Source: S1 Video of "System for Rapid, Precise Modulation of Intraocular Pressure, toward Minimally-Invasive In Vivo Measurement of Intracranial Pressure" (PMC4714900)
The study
The authors build a system that sets and records intraocular pressure (IOP) through fine needles in the anterior chamber, and test it on an artificial eye, enucleated pig eyes and living tree shrews.

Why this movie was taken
It is a proof of concept in one anaesthetised adult tree shrew (Tupaia belangeri), pupil dilated with phenylephrine. IOP was gradually lowered from 10 to 3 mmHg over about 70 s by manually lowering a saline reservoir connected to the eye. The optic nerve head and retinal vessels were filmed in colour, without fluorescent markers, through a slit lamp with a hand-positioned 78 dioptre lens, at 30 frames per second. The caliber of one selected vein was measured along a fixed line in the green channel. Heart rate is about 180 beats per minute. Single panel; no clock, pressure readout or scale bar in the frames shown, which do not mark the measured vein. The exact alignment of movie and pressure ramp is not stated.

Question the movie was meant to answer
Does the appearance or caliber of the retinal veins change as IOP is lowered, and if so, when and how?

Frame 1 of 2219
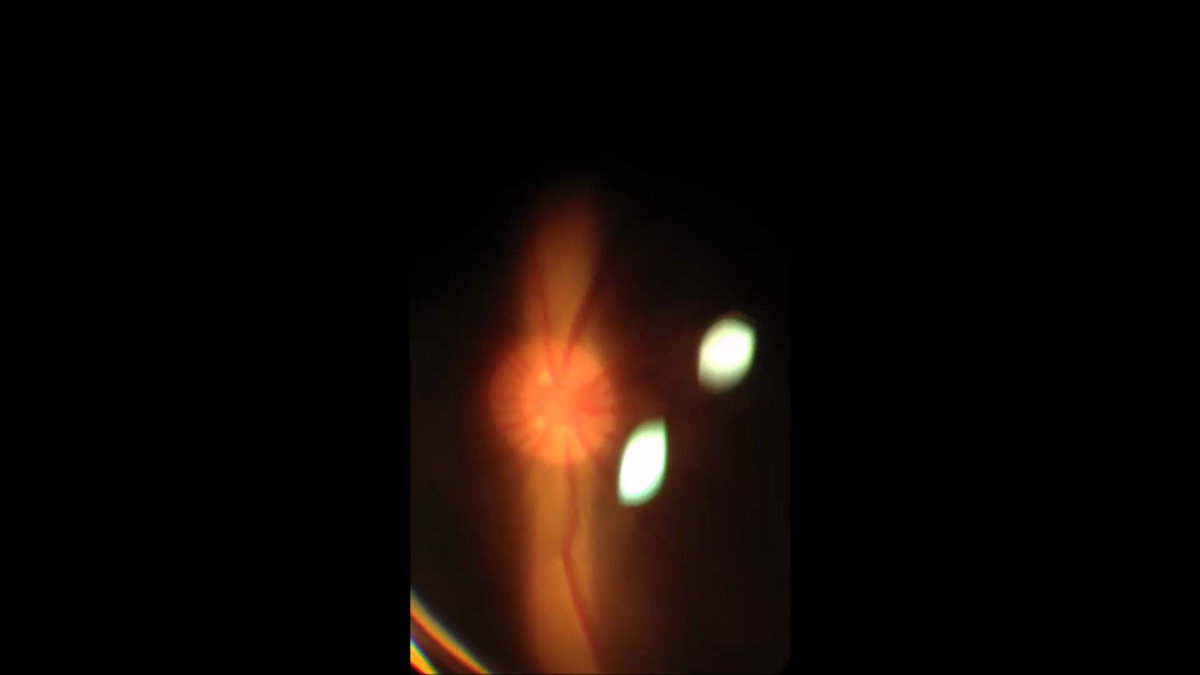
The retina's inner circulation enters and leaves the eye at the optic nerve head, where ganglion-cell axons also exit. Arterial blood feeds the retinal capillaries, and thin-walled veins collect it and drain back through the disc into the optic nerve, where cerebrospinal fluid pressure surrounds the nerve. Haemoglobin absorption makes the vessels stand out here: larger trunks leave the disc in opposite directions, and many fine vessels radiate across its rim.

Intraocular pressure (IOP) squeezes these veins from outside. In other eyes, blood pressure inside them normally stays just above IOP near the exit, and downstream pressure, influenced by intracranial pressure, sets how easily they drain. Lowering IOP should therefore reduce compression; if downstream pressure becomes limiting, vein caliber or pulsation may change. The experiment asks whether and when that happens.

At this point the retina is perfused, probably near the starting 10 mmHg. The large angled vessel beyond the disc, plausibly a vein, carries a continuous blood column with no collapsed segment; it looks fainter and slimmer near the disc than beyond its bend, although uneven focus could contribute. One frame cannot reveal pulsation or flow, so this is the baseline for later comparison.

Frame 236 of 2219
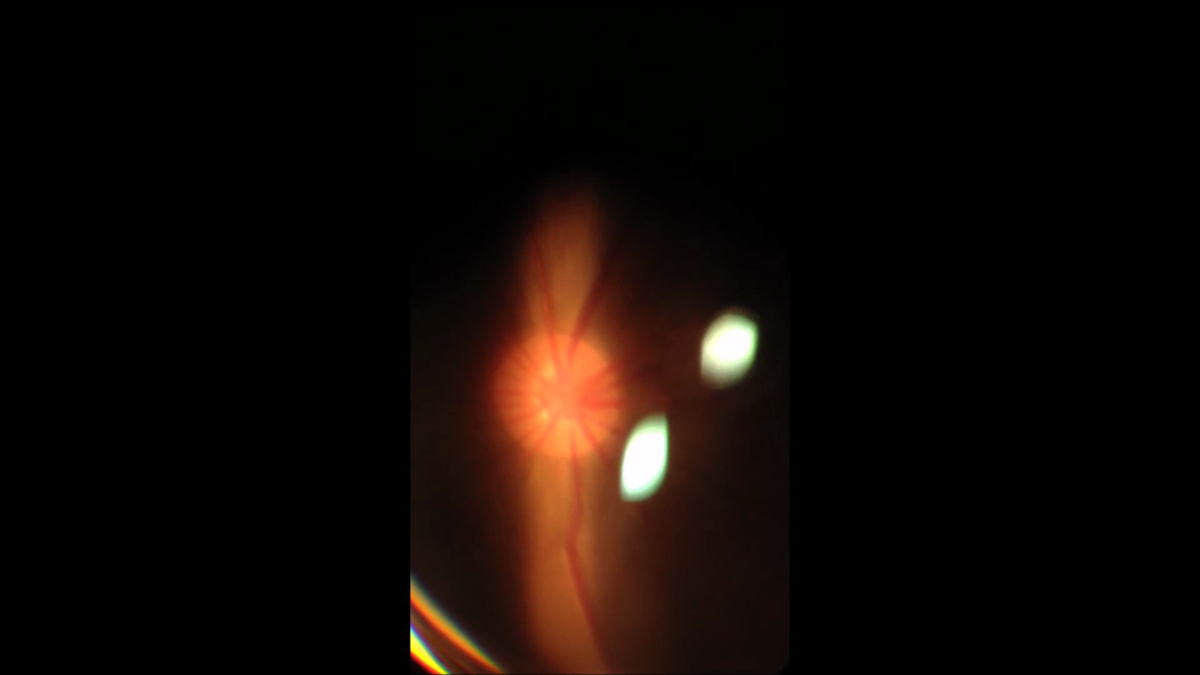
The retinal veins keep draining without a visible change of state over these roughly 8 s, about 23 heartbeats. The large angled vessel still carries an unbroken blood column from the disc through its bend, with no lasting widening, narrowing or collapse. Its slimmer, fainter stretch near the disc persists, so it is not a brief event such as one pulse. The fine vessels at the disc rim also remain filled; their slightly crisper look now comes with a shift of the whole view and probably reflects focus.

If the ramp began with the movie and was steady, IOP would have fallen by only about 0.8 mmHg. In other eyes, pressure inside the veins tends to follow IOP while IOP exceeds downstream pressure, so the pressure across the vein wall, and hence caliber, may barely change. The ramp may also not have started. These views, about four heartbeats apart, cannot exclude small pulsations.

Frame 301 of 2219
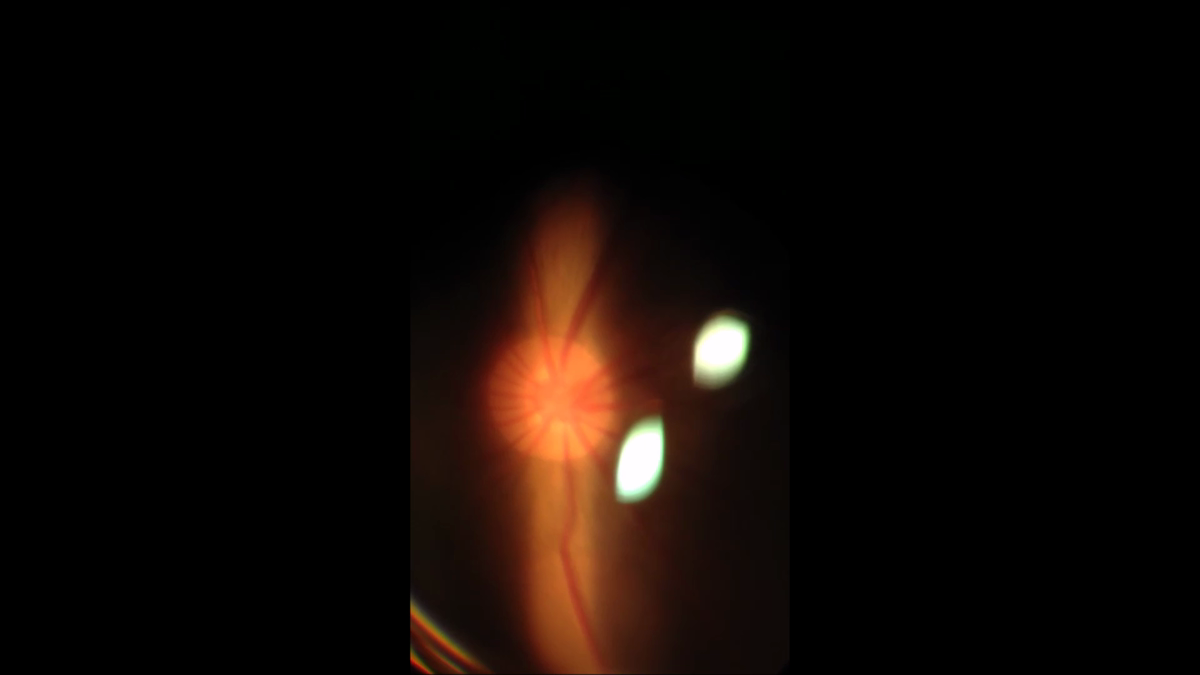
The retinal circulation keeps draining without a clear change of caliber over these roughly 2 s, about six or seven heartbeats. The large angled vessel, plausibly a vein, stays filled from disc to bend and beyond, with no segment collapsing or swelling. Its stretch near the disc and one trunk on the opposite side of the disc look somewhat more distinct, but the whole fundus has moved under the slit beam, so lighting and focus explain this better than extra blood. That also supports an optical share in the faintness near the disc noted earlier.

If the ramp started with the movie, IOP would now be near 9 mmHg. The veins' stability would fit pressure inside them falling along with IOP, leaving the pressure across their walls nearly constant, but a ramp not yet begun would look the same. The views fall about one heartbeat apart, so they may catch similar phases of the pulse and cannot rule out small venous pulsations.

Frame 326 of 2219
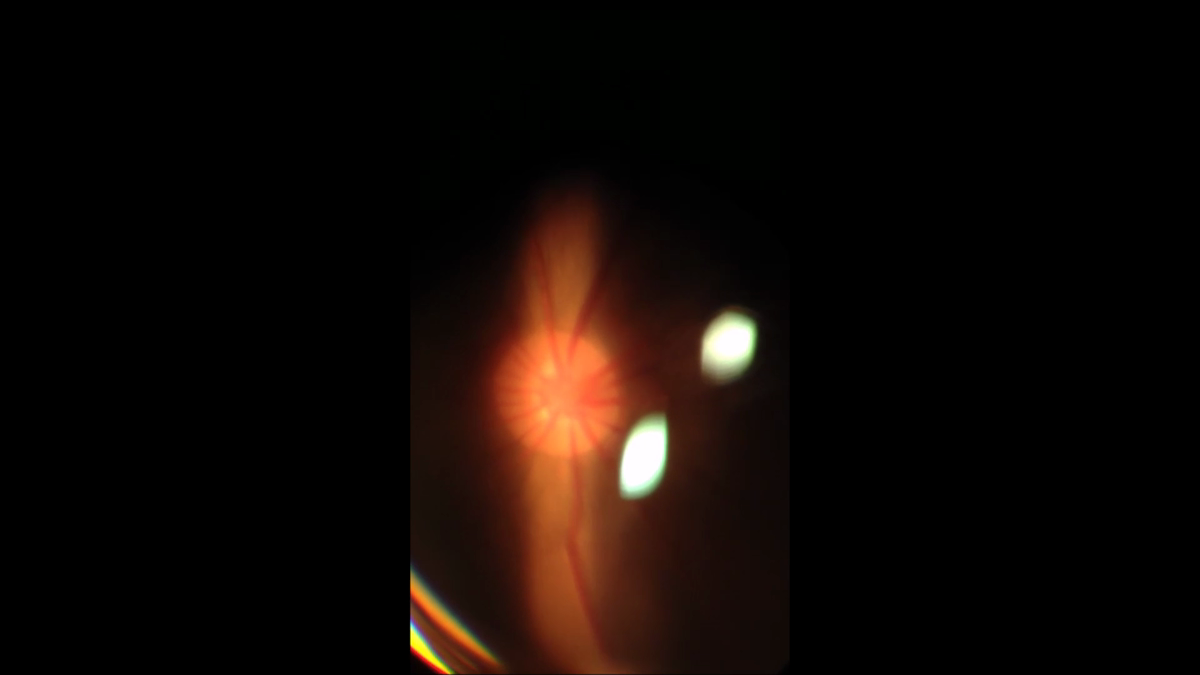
The retinal veins hold a steady caliber through about two and a half heartbeats (0.8 s), now followed at several phases within each beat. The large angled vessel, plausibly a vein, keeps an unbroken blood column from the disc through its bend, and no segment empties and refills in time with the pulse. The trunks on the opposite side of the disc and the fine rim vessels also stay filled. The large vessel's slightly softer, fainter edges come with a drift of the whole fundus and weaker light, so they do not indicate narrowing.

This extends the earlier notes by making a large, beat-by-beat venous collapse unlikely here, though changes smaller than the blur could still be missed. Even if the ramp is running, IOP would have dropped only about 0.1 mmHg in this interval, probably too little to alter the pressure across the vein wall noticeably.

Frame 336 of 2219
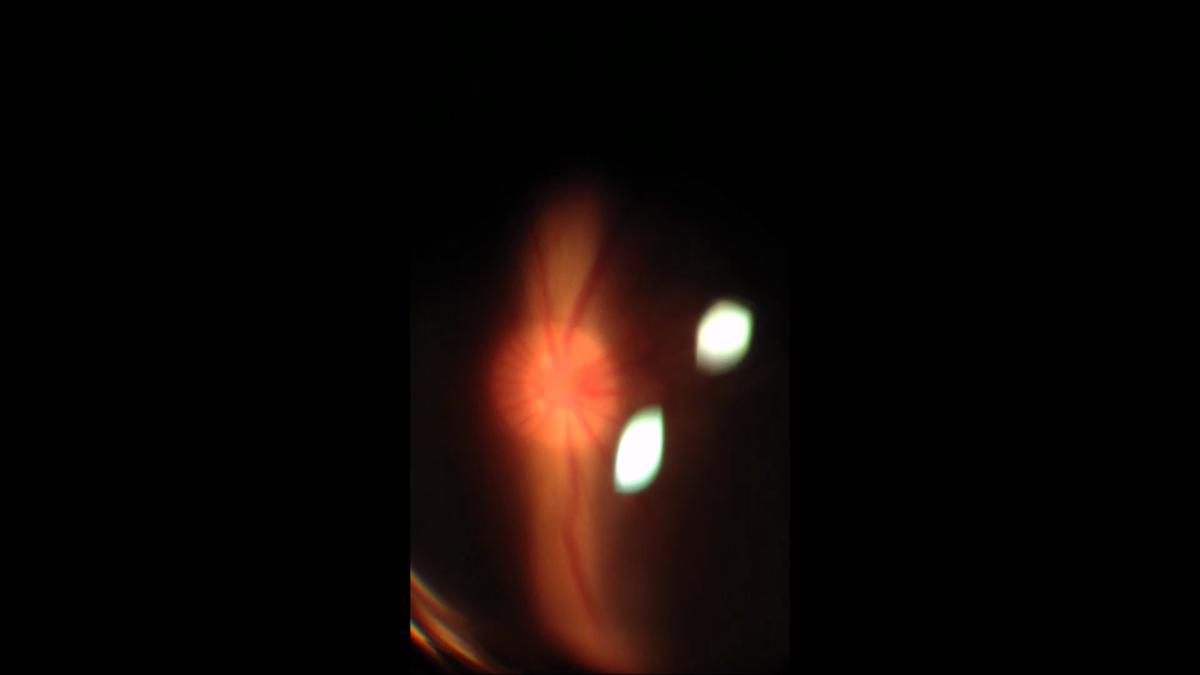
The retinal veins show no resolvable pulse through this interval, which at about 0.33 s spans one heartbeat. The large angled vessel, plausibly a vein, keeps its blood column from the disc past its bend, and neither it nor the trunks on the opposite side of the disc empty and refill partway through. By the end the large vessel looks broader and softer, but the disc margin and fine rim vessels blur at the same moment as the fundus shifts, so this is defocus or motion rather than dilation.

Start and end fall at nearly the same cardiac phase, so a pulse would have to appear between them, and none does above the blur. Probably the pressure across the vein wall stays positive throughout the beat. If the ramp is running, IOP would have dropped only about 0.03 mmHg, so any effect of lowering it must be sought over longer intervals.

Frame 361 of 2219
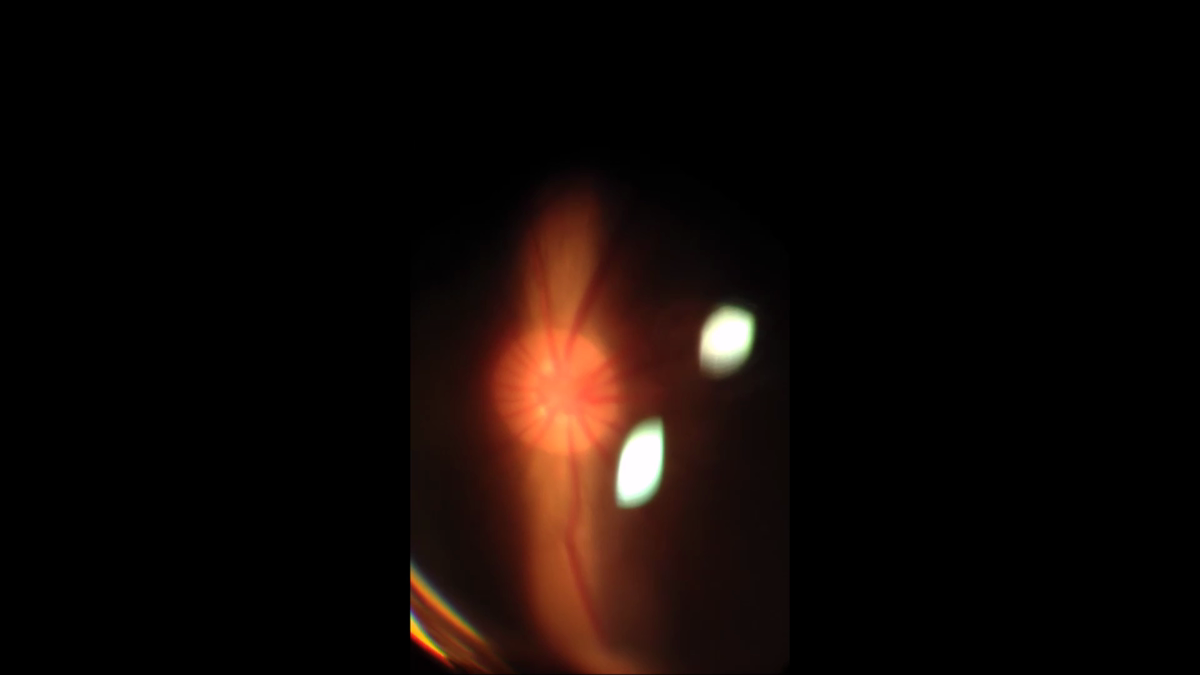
The retinal veins keep the same filling through these roughly 0.8 s, about two and a half heartbeats. The large angled vessel, plausibly a vein, looks slimmer and crisper than at the start, but the disc margin and fine rim vessels sharpen with it, gradually and without a beat-by-beat rhythm. Returning focus therefore explains the change better than constriction, and this supports the earlier reading that its broadening was not dilation. The trunks on the opposite side of the disc also stay filled.

Even in this better focus, the stretch between disc and bend remains paler and slimmer than the part beyond, so optics may not be the whole cause. Probably the nerve-fibre layer, which thickens toward the disc as ganglion-cell axons converge, partly veils the blood column there; a truly narrower segment is also possible. If the ramp is running, IOP fell only about 0.1 mmHg here, so the steady caliber says little about its effect.

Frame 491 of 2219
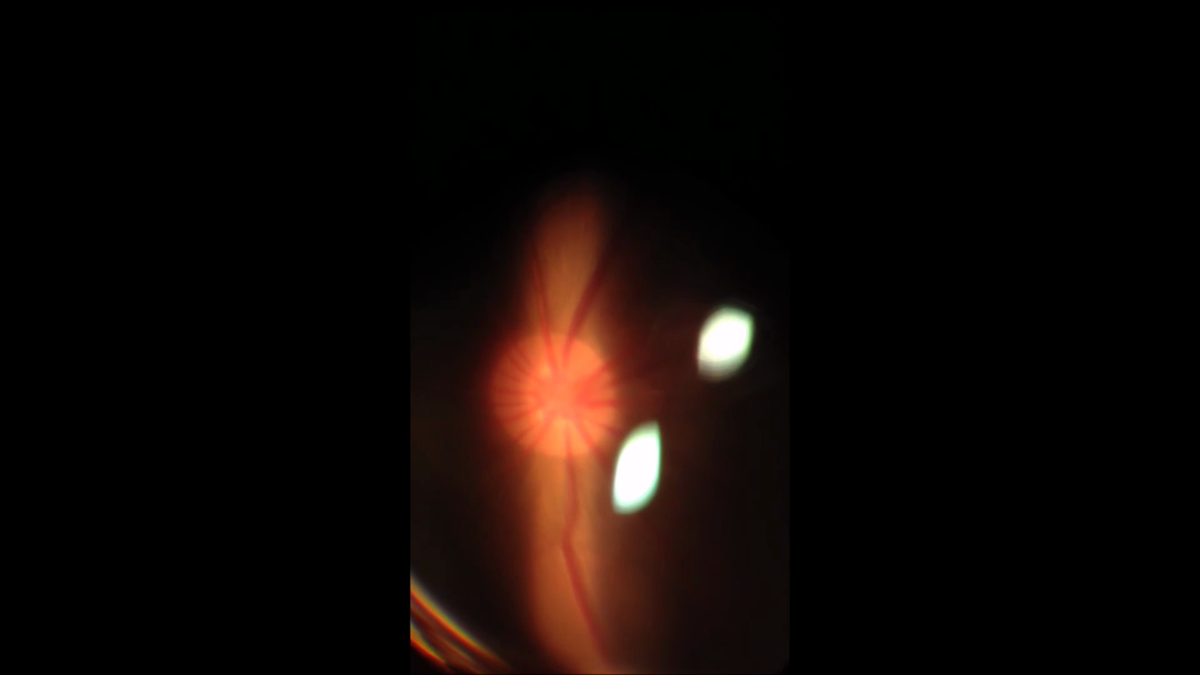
The retinal veins hold their caliber over these 4.3 s, about 13 heartbeats, although every vessel comes to stand out more. The large angled vessel, plausibly a vein, darkens most clearly beyond its bend, but its width there does not change measurably. The trunks on the opposite side of the disc keep their widths too. The fine rim vessels gain contrast by a similar proportion, about an eighth, and they do so all round the disc.

A change shared by every vessel, whatever its size, fits clearer focus and light as the fundus drifts. Venous filling should affect veins more than arteries and should broaden them as well as darken them. No segment collapses.

If the ramp began with the movie, IOP would now be about 8.4 mmHg, some 0.4 lower than at the start of the interval. Unchanged caliber would fit pressure inside the veins falling in step with IOP, so that the pressure stretching their walls stays about the same.

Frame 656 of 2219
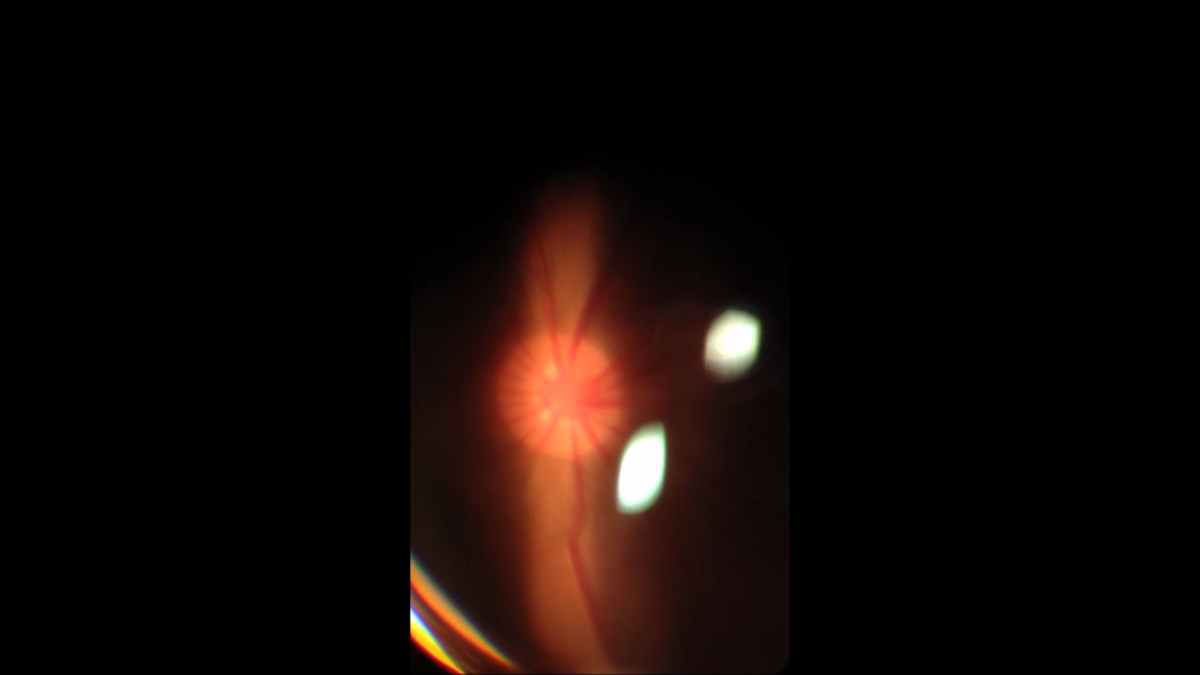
The retinal veins keep draining at the same caliber over these 5.5 s, about 16 heartbeats. The large angled vessel, plausibly a vein, stays continuous from disc to bend and beyond, but ends looking a little slimmer and paler, mainly past the bend. The trunks on the opposite side of the disc and the fine rim vessels remain filled and keep their widths. The angled vessel's paling is local, its measured width changes by no more than the noise, and the fundus drifts under the beam, so I would not call it constriction.

If the ramp began with the movie, IOP would now be near 7.8 mmHg. The lack of widening in any trunk probably means pressure inside the veins is still falling nearly in step with IOP, so their walls are not stretched further; a delayed ramp remains possible. No segment collapses, but small pulsations could still be missed.

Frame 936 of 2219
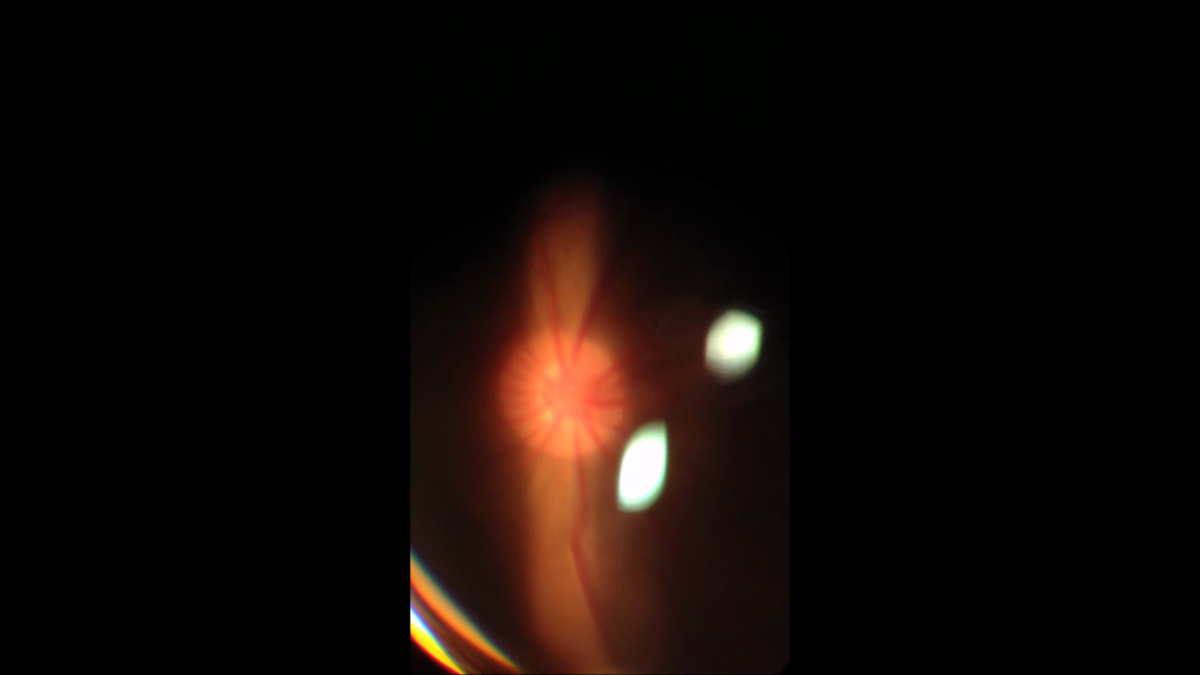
The retinal veins still drain without a sustained change of caliber over these 9.3 s, about 28 heartbeats. The large angled vessel, plausibly a vein, keeps a continuous blood column from the disc past its bend at the several phases of the beat seen here, neither collapsing nor progressively widening. The trunks on the opposite side of the disc and the fine rim vessels also stay filled. Small differences in sharpness and darkness come and go with drift and lighting, so the slight slimming in the last note gains no support as constriction.

If the ramp began with the movie, IOP would now be near 6.9 mmHg, about 3 below its start. Pressure inside the vein is probably still falling with IOP. Alternatively, downstream pressure may already hold it up, but a rounded vein resists further stretch, so added distending pressure would widen it less than the blur. A delayed ramp also remains possible.

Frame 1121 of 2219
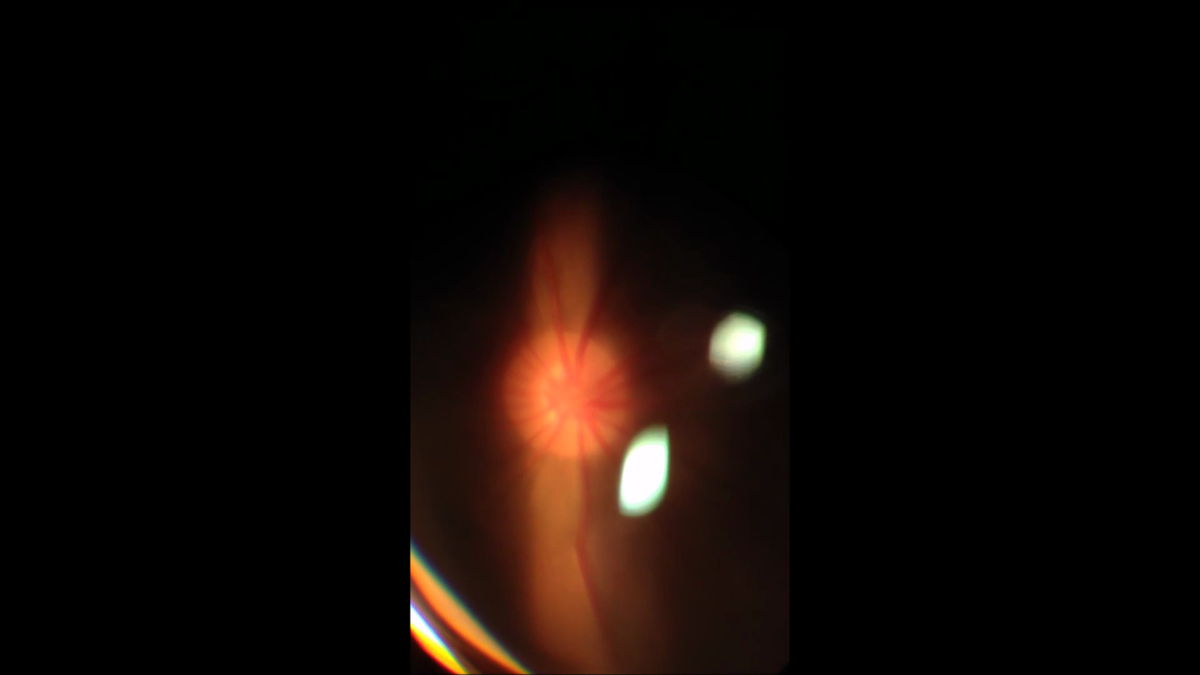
One vein-like trunk, on the side of the disc opposite the large angled vessel, may be starting to respond in the last half-second. Over 6.2 s, about 18 heartbeats, the retinal veins otherwise keep their caliber. At the very end, the segment of this trunk that crosses the disc toward the nerve becomes about half as dark again and slightly broader. Its neighbour darkens only a little and does not broaden, and the fine rim vessels do not follow. The fundus is drifting, so lighting may contribute, and so short a change could yet be reversed.

The large angled vessel stays filled from disc to bend and beyond. Its paler look at the end comes as it slips toward the dim edge of the slit beam and fits lost contrast better than constriction. A faint fine vessel seems to meet it at the bend, perhaps a tributary.

If the ramp began with the movie, IOP would be near 6.3 mmHg, just past half of its planned fall. A vein's exit is where caliber should respond first: in human eyes pressure across the wall is near zero there and the vein may be partly collapsed (PMC12710786). Pressure inside the other veins is probably still following IOP down.

